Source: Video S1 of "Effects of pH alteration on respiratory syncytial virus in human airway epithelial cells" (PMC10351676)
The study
The authors treat primary human airway epithelial cells from healthy donors with Optate, an alkaline glycine-based buffer designed to be inhaled, or with PBS, and test what this does to infection by respiratory syncytial virus.

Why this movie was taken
It is the before-treatment recording in a series on ciliary motion; the other movies are listed as 30 min to 8 h with Optate. The cells are presumably human airway epithelial cells cultured at air–liquid interface, but the list does not state this. It is a single greyscale-looking transmitted-light view with no apparent fluorescent marker. The whole picture shifts between the first and last frames, and orange patches near the top shift too; their origin is not stated. Magnification, scale, frame interval and duration are not given; about half of the frames are duplicates.

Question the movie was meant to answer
Is ciliary motion visible on these cells before Optate is applied, and where in the field and how does it look?

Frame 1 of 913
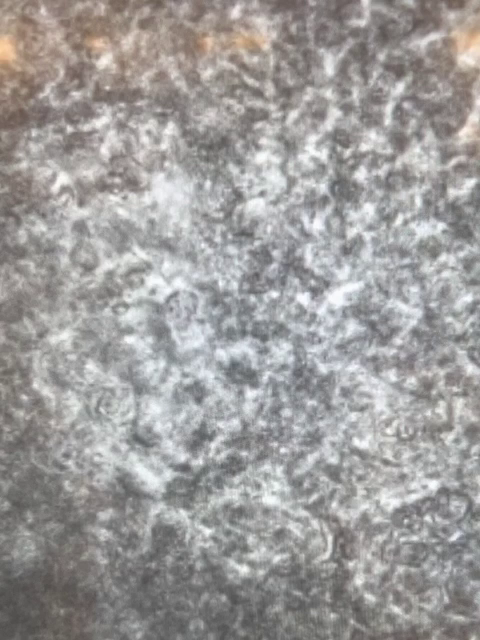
The system is probably a sheet of human airway epithelium, grown with its apical face open to air. In such cultures, ciliated cells each carry a couple of hundred motile cilia, goblet cells secrete mucins, and basal cells renew both. Axonemal dynein, powered by ATP, slides the microtubule doublets of each cilium so that it bends, typically around ten times a second, and the combined strokes move mucus along the surface. RSV enters mainly through ciliated cells, and a buffer meant for inhalation must not stop their beat. Axonemes are also pH-sensitive: in other airway work, mild intracellular alkalinization speeds beating and acidification slows it. This pre-Optate recording therefore sets the baseline for the treated time points.

For now, the layer looks crowded and continuous, its fine refractile mottling showing no obvious bare gap. Contrast comes from refraction through superimposed cell bodies, apical surfaces and perhaps mucus, so cell borders are mostly unclear. A few rounded bodies stand out, including a granular one left of centre and a cluster toward the lower right; these could be swollen or shed cells, or mucus globules. No single cilium is resolved, and one still cannot show beating. Active cilia should appear as rapid, local, repeating flicker, distinct from shifts of the whole picture.

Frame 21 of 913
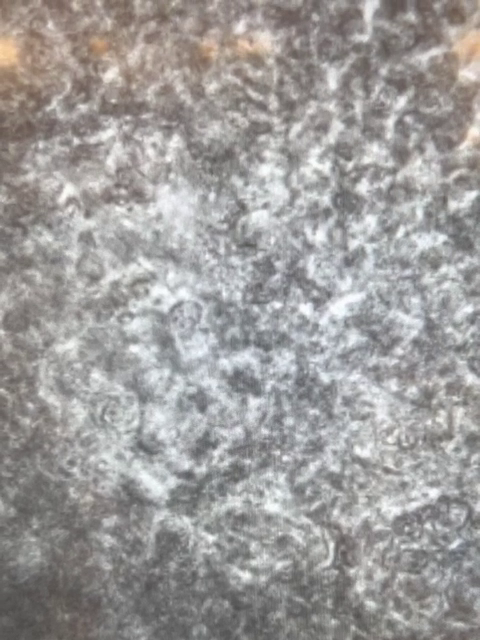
The epithelium already shows rhythmic local motion, most likely ciliary beating, while the layer as a whole keeps its arrangement. The lower edge of the granular body and the pale area beside it rock to and fro about once every ten frames, and a patch farther up and to the left, beyond the smooth pale area, does the same. Only about two strokes fit into this interval, so the rhythm still has to prove that it lasts.

The granular body, the lower-right cluster and the mottling also move down and slightly right together. That is a shift of the view or culture, not of single cells, and the rocking is much smaller and comes on top of it. The rounded bodies keep their places. If they were loose on working cilia they should be carried off, so they are probably attached or embedded. The granular body is rocked without being carried away, as expected if cilia are tugging at something held in place.

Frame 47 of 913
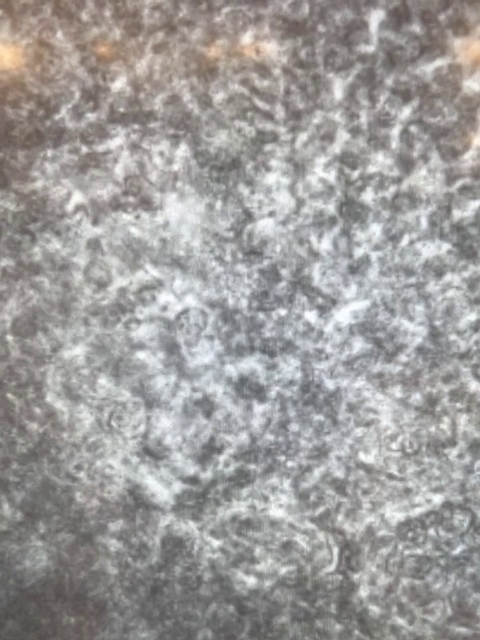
The epithelium keeps up its rhythmic motion, and different patches run at different rates, which is what separately beating ciliated cells would do. The patch at the granular body's lower edge still completes a stroke about every ten frames. Left of the granular body the texture sways about every twelve frames, and so does part of the upper right, where a neighbouring spot takes about fourteen. A shake of the camera or culture would move all of these together at one rate.

The granular body, the lower-right cluster and the bright ridges shift down and right together, keeping their spacing. This is the earlier movement of the whole view, not mucus transport, because mucus carried by cilia would slide past the cells beneath it. No cell visibly rounds up, leaves the layer or exchanges neighbours. The upper right, with its small grains brightening and darkening between the ridges, is therefore a ciliated area, though single cilia are not resolved.

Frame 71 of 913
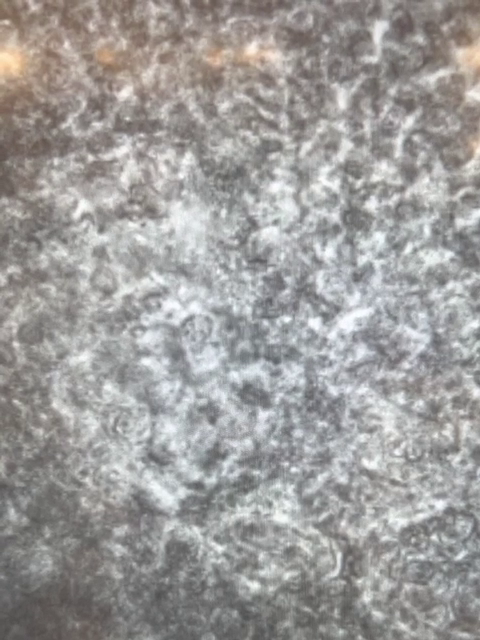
The epithelium continues to beat in the same patches, and the contrast with quiet areas now makes the case firmer. The bright oblique ridge right of centre shows no comparable rhythm, although it lies in the same moving view and is at least as sharply seen. The patches at the granular body and to its left go on swaying. The rhythm thus belongs to particular places in the tissue.

The branching pale ridges in the upper right keep their shape as the view drifts down and right. They are probably cell borders, surface folds or anchored mucus. Between and beside them the texture brightens and dims about every eleven to fourteen frames. Cilia can move the thin liquid around them and return to their starting position without displacing attached material, so stable ridges beside a beating surface are no contradiction. No loose strand slides away, so beating is seen here without visible transport.

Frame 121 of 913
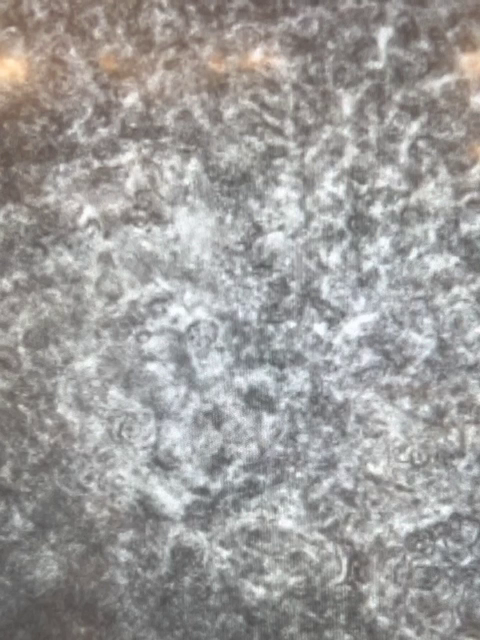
The epithelium beats steadily over this longer interval, long enough for about five strokes at the granular body and about four in the upper right. The same patches stay active: around the granular body, to its left, toward the upper left and among the upper-right ridges. The oblique ridge and the lower-right cluster stay quiet. Such a mosaic fits airway cultures, in which ciliated cells are interspersed with secretory cells, although cilia lying outside the focal plane could make a ciliated cell look quiet too.

Fine vertical striping comes and goes across the field and is probably produced by the recording. It cannot explain the beating, because it crosses cells freely, whereas the rhythm is confined to patches and changes rate from one patch to the next. The layer shifts down and right as one, and no cell or mucus strand travels across its neighbours.

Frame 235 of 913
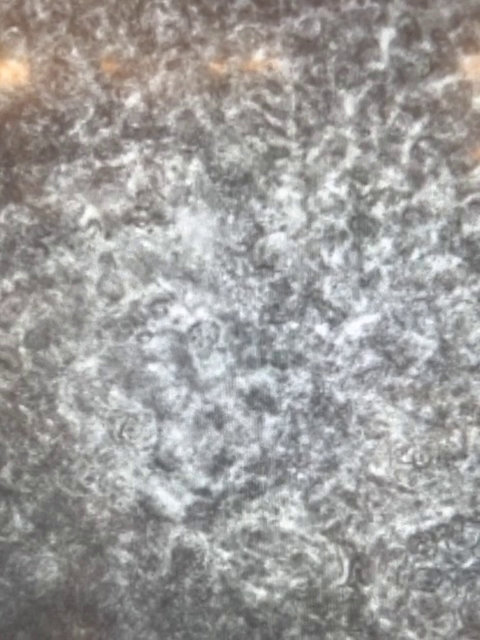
The epithelium sustains its ciliary beating through this long interval with no pause and no clear change of rate. The patch at the granular body completes about eleven strokes and the patch left of it about nine. Each patch keeps its own tempo, so the dynein motors are evidently supplied with ATP and no stimulus is changing the beat.

The layer itself shifts by only a few pixels, so the rhythm is easy to separate from movement of the view. Transport is a different matter. In well-ciliated airway cultures mucus can travel tens of micrometres per second, yet no strand or globule visibly crosses its neighbours here. Mucus may be scarce, anchored or out of focus, or the beating patches may be too scattered to drive a common flow. Very faint or fast material could be missed.

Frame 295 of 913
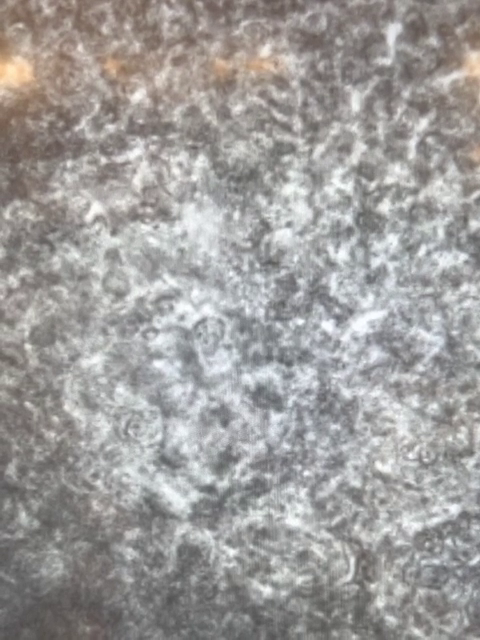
The epithelium goes on beating while the view reverses its drift, which shows again that the two are independent. The granular body, the ringed body, the lower-right cluster and the ridges now shift right and slightly up together, yet the patch at the granular body keeps its ten-frame stroke and the upper-right patches keep their slower ones. A reversal of the whole layer does not fit mucus flow, which in a polarized patch should keep its direction and move loose material relative to the cells.

The patch on the granular-body side of the large dark hollow also shimmers about every eleven frames. The oblique ridge farther right and the pale patches around it show no rhythm. The granular body's outline looks a little crisper, and its rocking is enough to vary the outline without any swelling or rounding.

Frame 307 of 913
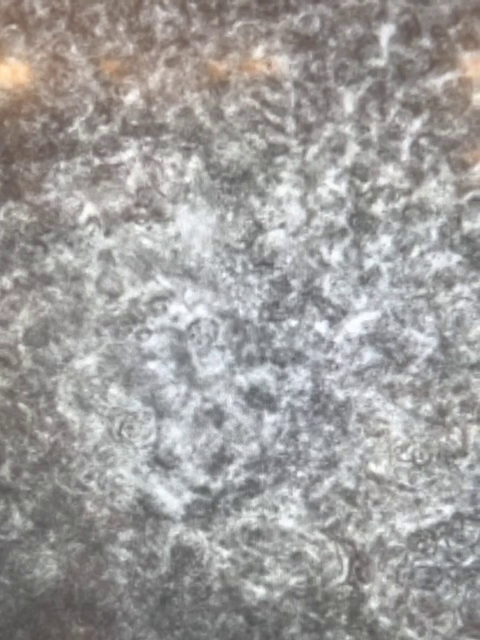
The epithelium is caught during roughly one ciliary stroke. In this short interval the pale area at the granular body's lower edge swings out and back about once, in step with the ten-frame rhythm seen before, and the patches left of it and in the upper right pass through part of their slower cycles or just complete one. One stroke alone could not be told from a random flicker; it is the match with the earlier rhythm that makes it a beat.

The granular body, the ringed body, the lower-right cluster and the ridges move left together by the same small distance, reversing the last shift. Back-and-forth movement of the whole layer fits unsteady recording. No mucus slides past the cells.

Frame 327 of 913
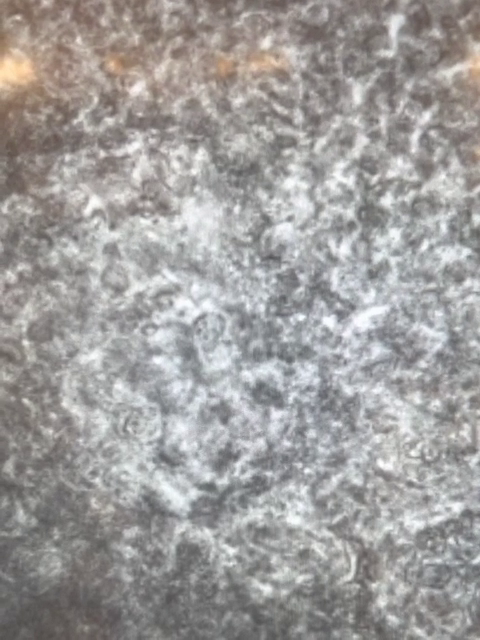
The epithelium keeps beating, and the rounded bodies are being rocked by it. The granular body's outline grows clearer and appears longer toward its lower side, where the strongest motion of the area lies. There the texture swings from side to side by a few per cent of the body's width, about twice in this interval. Changes in its outline are therefore at least partly the stroke itself and not growth or swelling.

The ringed body's rim trembles more weakly and more slowly, about every twelve to fourteen frames, close to the tempo of the cells beside it. It is probably shaken by its neighbours; whether either body carries cilia cannot be told. In the upper right the patches between the ridges keep their slower rhythm. The whole layer moves right and slightly up, undoing the last shift, without any sliding of mucus.

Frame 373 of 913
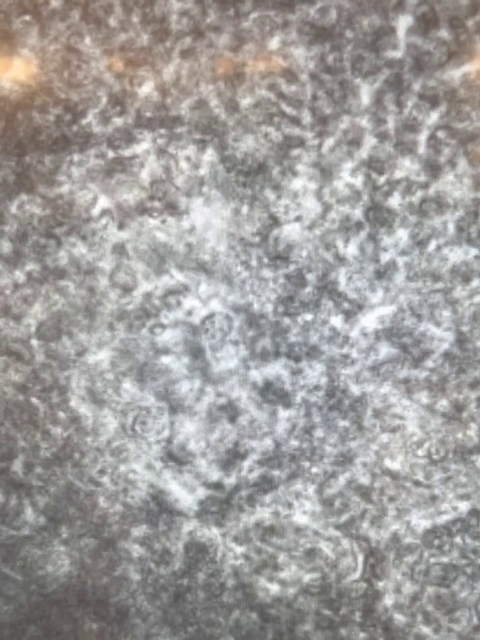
The epithelium maintains its beating patches while the view drifts right and then nearly holds still. During the still phase the granular-body patch and the patch beyond the smooth pale area keep stroking about every ten frames, so the motion needs no help from the drift.

The orange patches stay almost fixed while the cells shift. They are probably room light reflected in a microscope screen that is being filmed with a hand-held camera, since other recordings of this series show the edge of such a screen and similar orange patches. That explains the drifting view and the striping without any movement of the culture. Cell neighbours stay the same and nothing slides across them, so there is neither migration nor visible transport.

The ringed body's rings are clear again and the granular body's outline has softened. Small, reversible changes like these fit rocking or blur better than a change of cell shape.

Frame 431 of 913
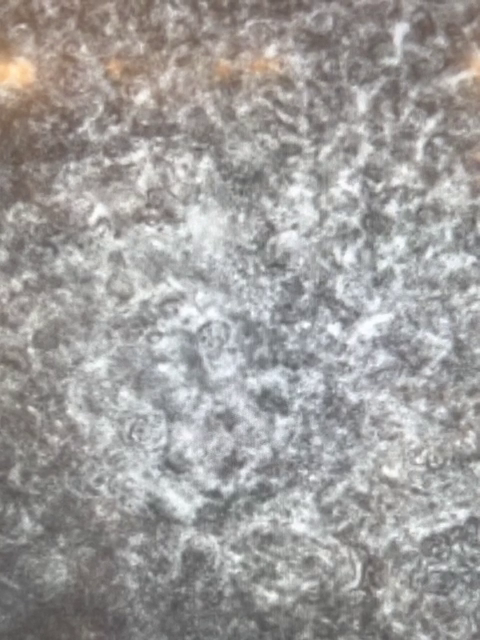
The epithelium shows ciliary activity beside the large dark hollow, just right of and below centre, as well as at the patches already known. On both sides of the hollow the small bright points shimmer about once every eleven frames. They come and go without net travel, as expected of cilia that bend and return while the cell bodies beneath stay put. The beat is stronger on the side facing the granular body, whose own patch runs slightly faster, at about ten frames a stroke. Two neighbouring areas with different tempos are probably different cells, or groups of cells, that are not locked together.

The hollow keeps its shape and so does the oblique ridge, which shows no rhythm. The sheet shifts down and slightly left, the reflections less. No mucus slides across the cells, so this is beating without visible transport.

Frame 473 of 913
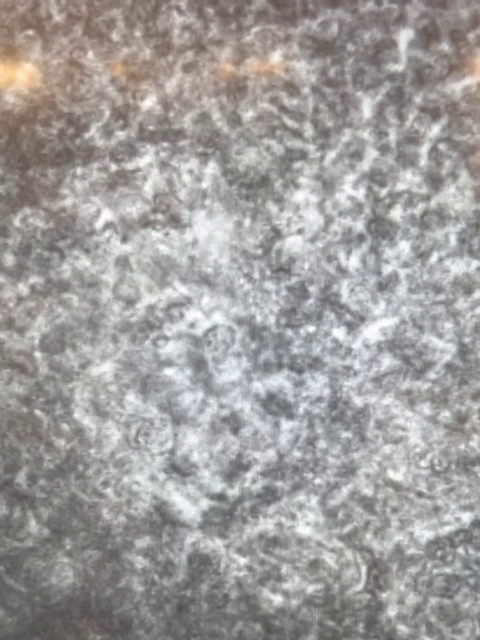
The epithelium keeps beating beside the large dark hollow, and the rhythm there, about four strokes in this interval, is not the striping that also crosses the area. Just below it lies a slower area at about fourteen frames a stroke, so three tempos sit within a short distance: the granular-body patch, the patch beside the hollow and this one. Striping or screen flicker would not change tempo at cell-like boundaries.

Neighbouring cilia usually coordinate through the fluid they move, and in well-ciliated epithelia their strokes form metachronal waves. Here such coordination seems to reach across single patches but not between neighbouring ones. The oblique ridge stays quiet. The whole layer shifts right and slightly down together, and no mucus slides past the cells.

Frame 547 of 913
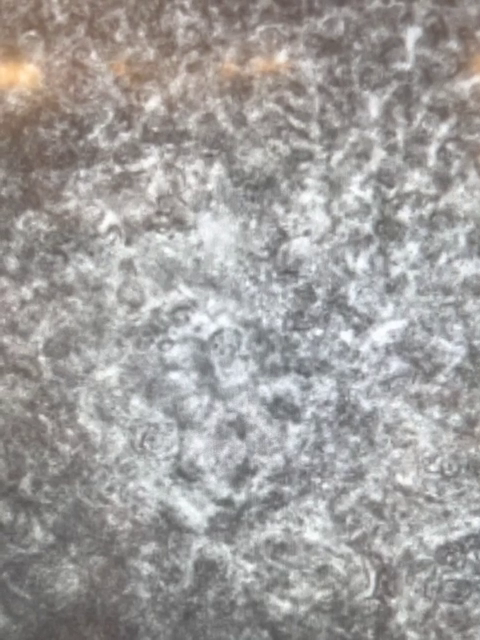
The epithelium beats throughout this interval, and at the granular body the swing weakens about midway and then recovers. Two beating areas meet there, the body's own patch at about ten frames a stroke and a neighbour just to its right at about eleven. Where both tug on the same material, their strokes should add up and then cancel about every hundred frames, which would produce this waxing and waning without any change in the cilia. The patch beyond the smooth pale area, which has no such neighbour, varies much less.

The view slips left and then swings right and down by the end, while the reflections barely move. The patches keep their tempo through both movements. In the upper right the ridges persist with the texture between them still pulsing, and no mucus slides over them.

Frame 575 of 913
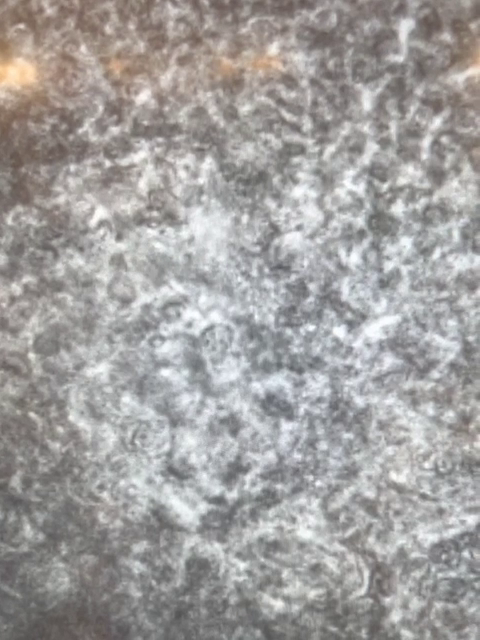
The epithelium keeps its beating patches, and the smooth pale area above the granular body can be set against them. Fast cilia could in principle smear their own detail into such a surface, but this area is one of the quietest in the field. Only a faint trace of the ten-frame rhythm reaches it, probably from the active patch on its upper-left side. It is more likely mucus, or a surface lying out of focus.

On its other side, next to the small dark cleft, the grain does pulse, about every fourteen frames, which gives two strokes in this interval. The rounded bright body beside the cleft shows no rhythm. The layer holds nearly still and then shifts left and slightly up, with the reflections shifting less in the same direction, and no mucus slides over the cells.

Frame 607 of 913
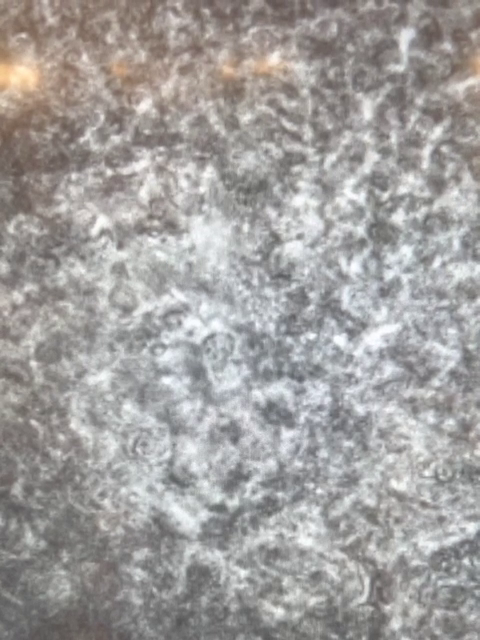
The epithelium separates clearly here into still structures and beating ones. Several bright points beside the oblique ridge persist and travel with it as the layer moves down, so they are fixed refractile structures such as anchored mucus or surface folds, and the ridge shows no rhythm. Nearer the large dark hollow the grain still pulses about every eleven frames, so the ciliary activity lies around the hollow and stops short of the ridge.

The granular-body patch swings strongly again, about three strokes in this interval, which fits its recurring rise and fall. The smooth pale area stays quiet and keeps its outline. Fairly regular dotting in places is recording texture. The cells keep their neighbours and no mucus slides across them.

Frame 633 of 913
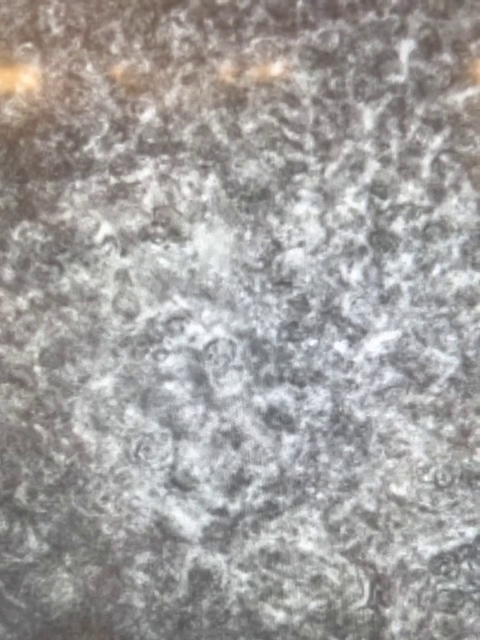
The epithelium keeps its upper-right ciliated group active, and its make-up can be described. At least three adjoining areas pulse there, one about every eleven frames, one about every twelve and one about every fourteen. They are probably separate ciliated cells or small groups of cells, each with its own tempo. The branching ridges among them neither bend nor drift away, which supports cell borders, surface folds or anchored mucus.

The layer drifts down together. The ridges seem to move a little farther than cells near the lower edge, but the change is gradual and neighbours stay in contact, so a slight tilt of the camera explains it better than stretching of a junction-bound sheet. No loose mucus passes over the beating areas.

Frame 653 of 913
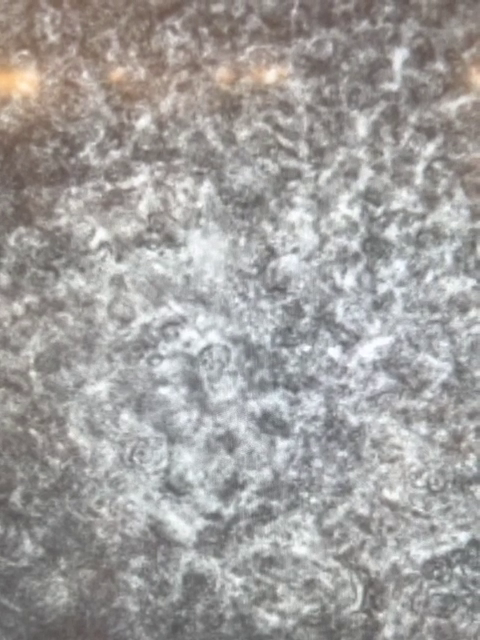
The epithelium beats on while the view shifts left and slightly down. The granular-body patch and the patch beyond the smooth pale area complete about two strokes here, and the slower upper-right areas about one and a half. The motion is smooth enough to follow from one image to the next, so a stroke of about ten frames still covers about five distinct images.

About half of the movie's frames are duplicates. If the file plays at sixty frames a second, which is not stated, the strokes come to roughly four to six per second. In other work human airway cilia beat at about twelve per second, both in tracheal samples (PMC7468155) and in nasal samples at room temperature (PMC8305583). Slower beating here could reflect cooling, the culture or mucus load, but an unknown playback rate or slow screen refresh could distort it as well. Tempos can be compared safely only within this recording.

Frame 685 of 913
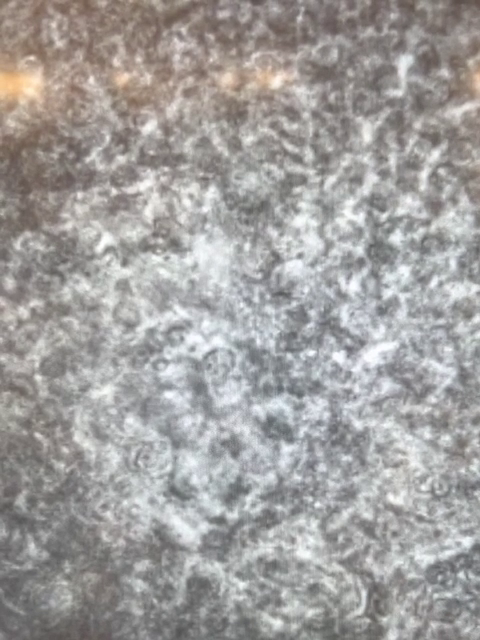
The epithelium remains a mosaic, with active patches set in a larger quiet area. The upper-right areas pulse beside the ridges and along the edge of the dark hollow they partly enclose, while many neighbouring hollows stay dark and still. If the ridges are cell borders, which is only a guess without a scale, the still hollows could be the faces of secretory cells, or of ciliated cells whose cilia are still or out of focus. These frames cannot separate the three.

Around the granular body, to its left and next to the large dark hollow, beating continues at the tempos seen before. The layer shifts down and then right, moving farther than the reflections, so this is again movement of the camera against the screen. Nothing slides across the cells.

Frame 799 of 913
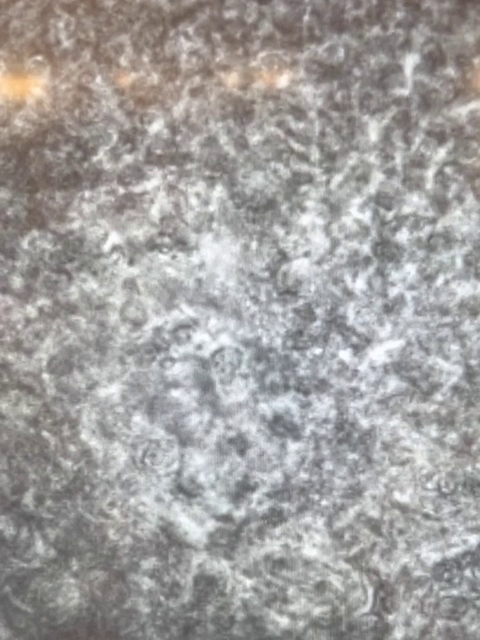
The epithelium sustains its beating over this longer interval, with about eleven strokes at the granular body and about eight next to the small dark cleft right of centre. The cleft's edge sharpens and softens with that fourteen-frame rhythm, whereas the rounded bright body beside it shows none. The cilia there probably belong to the finely grained cell on the cleft's far side, and their sweep distorts the cleft without moving the body. Each patch holds the tempo it had before, so the baseline is steady.

The layer moves right and slightly up with small back-and-forth steps, the reflections about half as far, and no part of the sheet flows past another.

This also bears on the later comparison: adding Optate as a liquid could hydrate mucus and change refraction, so a clearer or fainter shimmer after treatment would not by itself mean a changed beat. Tempo and extent of the beating areas are the safer measures.

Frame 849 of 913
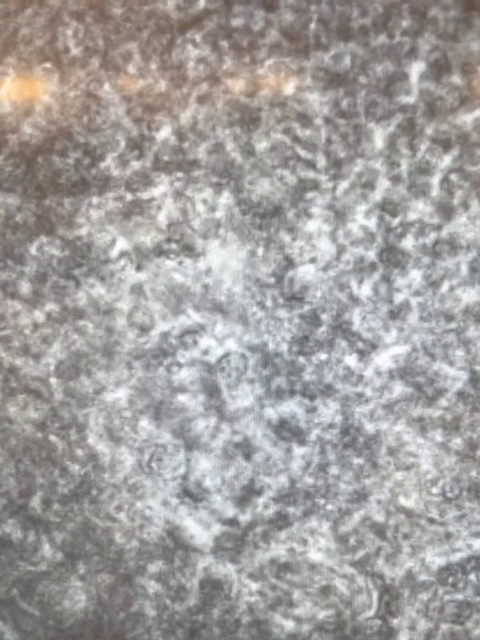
The epithelium beats in the same patches as before, which tells something about how mature the culture is. In other work airway basal cells need roughly three to four weeks at air–liquid interface to build a well-ciliated surface, with cover varying between donors and from patch to patch. Here motile cilia are evidently built and working, but in scattered groups: around the granular body and the large dark hollow, toward the left and upper left, and in the upper right.

The layer holds nearly still and then shifts right and down, and this time the reflections move about as far, so the camera probably turned or moved in a different way. The granular-body patch completes about five strokes regardless. The branch points of the ridges persist, and no mucus slides over the cells.

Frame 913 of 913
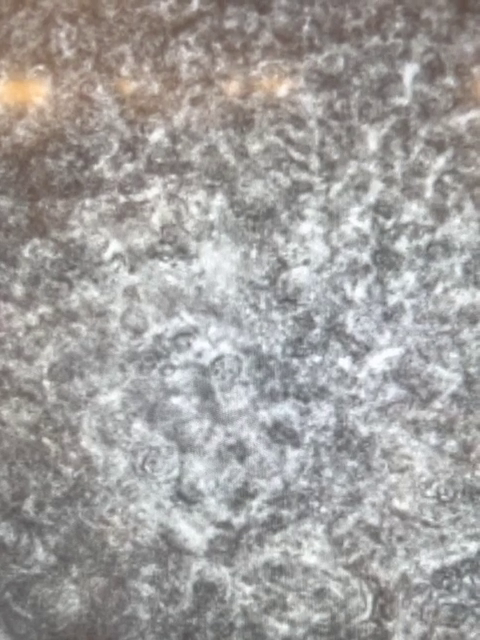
The epithelium ends the recording with its arrangement unchanged and its ciliated patches still beating. The granular-body patch and the one beyond the smooth pale area complete about six strokes in this interval, the areas beside the large dark hollow and in the upper right about five. Meanwhile the view drifts left, returns partway and drifts left again, and the oblique ridge stays quiet apart from that drift. The granular body's crisper rim fits its rocking, or slight blur, better than swelling.

Across the movie the rhythm never paused: about ninety strokes at the granular body, about seventy-five to eighty in the faster upper-right areas and beside the hollow, and about sixty-five in the slower ones. Most patches swing as one, but beside the hollow the pattern runs across the patch, away from the granular body, like a short metachronal wave. The sheet stayed coherent with no visible mucus transport. The baseline before Optate is therefore active, patchy and steady beating. Its absolute rate needs a known frame rate.

